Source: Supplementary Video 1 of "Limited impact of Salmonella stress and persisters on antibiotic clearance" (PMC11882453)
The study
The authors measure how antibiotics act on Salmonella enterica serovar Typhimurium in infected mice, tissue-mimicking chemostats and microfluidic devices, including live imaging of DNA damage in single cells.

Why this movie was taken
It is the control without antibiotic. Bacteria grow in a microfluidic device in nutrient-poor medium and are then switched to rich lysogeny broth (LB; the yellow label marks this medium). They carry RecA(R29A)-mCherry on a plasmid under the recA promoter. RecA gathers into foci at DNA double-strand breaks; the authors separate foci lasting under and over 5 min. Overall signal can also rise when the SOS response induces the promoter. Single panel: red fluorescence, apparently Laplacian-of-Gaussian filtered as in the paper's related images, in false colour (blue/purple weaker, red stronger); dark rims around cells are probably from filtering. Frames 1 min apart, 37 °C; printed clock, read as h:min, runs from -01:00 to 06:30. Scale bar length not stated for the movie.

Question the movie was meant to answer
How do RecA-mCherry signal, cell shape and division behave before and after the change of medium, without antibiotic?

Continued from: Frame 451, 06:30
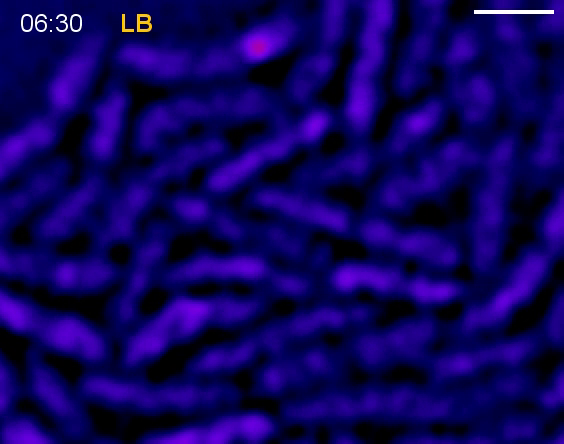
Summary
Salmonella must copy and segregate its chromosome before dividing. RecA assembles on broken DNA and can trigger SOS, which raises recA expression. In poor medium (-01:00 to 04:30), the cells grew slowly and divided occasionally. RecA stayed mostly diffuse, although single cells rose and fell independently: one RecA-rich from the start faded steadily, another held a 2–3 min focus at 00:20 and then climbed until about 02:00, and a flank rod rose after 03:15. The LB label came on at 04:30. From 04:34 several cells gathered RecA into foci, the most intense of the movie; at least five kept one for 10 min or more, with some weakening, and most had dispersed by 04:57. The cells then sped up, with the flank rod lengthening by nearly a fifth in 12 minutes by 05:23 and divisions clustering from about 05:29. By 06:30 the rods were generally longer and filled most of the field. Later foci appeared in scattered cells and mostly lasted 1–3 minutes; they strengthened again after 06:00, and one lasted about 10 min (06:13–06:23). Because RecA refilled the rods afterwards, these foci mainly redistributed existing protein. No general RecA rise or widespread filamentation appeared.

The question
The movie answers this partly. It clearly shows slow growth, short rods and mostly diffuse RecA before LB (-01:00, 03:45), then faster elongation, longer rods and frequent division afterwards (05:23, 05:59, 06:30). Without antibiotic, typical RecA does not rise and falls slightly as cells grow. Foci over 5 minutes occur in several cells right after the switch (04:34–04:48) and rarely later. In the enrofloxacin companion movie, where the drug goes on at clock zero and LB also at 04:30, RecA instead rises strongly in most cells and many grow into long filaments. The movie does not establish that foci mark double-strand breaks, because no DNA or independent break marker is shown. Filtering and focus drift limit comparison of RecA levels, crowding obscures late divisions, and one field gives no reliable frequencies.

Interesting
First, foci appeared almost together about 4 minutes after the LB switch, before visible growth acceleration. Sudden replication stress or an osmotic response could cause this. I am confident of the timing but unsure of the cause. Osmotically matched medium changes, a replication marker and a Gam-GFP break reporter would help separate the two.

Second, RecA repeatedly gathered near the same site in some cells, often close to an end. One outer rod did so about every 3–5 minutes from 04:47 to 05:15, each time for a minute or two; a central rod did so at 06:23–06:28. In E. coli, foci at replication-dependent breaks last a median of 1.5 min [PMC6028544], so single episodes fit fork repair, but their regular return is unexplained: repeated repair of one lesion or a recurrent off-DNA cluster. The recurrence is secure, the mechanism open. Co-imaging the nucleoid and Gam-GFP, and testing recB and DNA-binding-deficient RecA mutants, could distinguish them.

Third, single cells accumulated RecA in poor medium while several siblings stayed dim, one of them after a brief focus, and the original RecA-rich cell probably still divided. Sporadic, mild SOS or variable plasmid copy number could explain this; I am confident that the rises are real, but one case cannot link focus to induction. A chromosomal sulA reporter with a constitutive plasmid marker would test both.

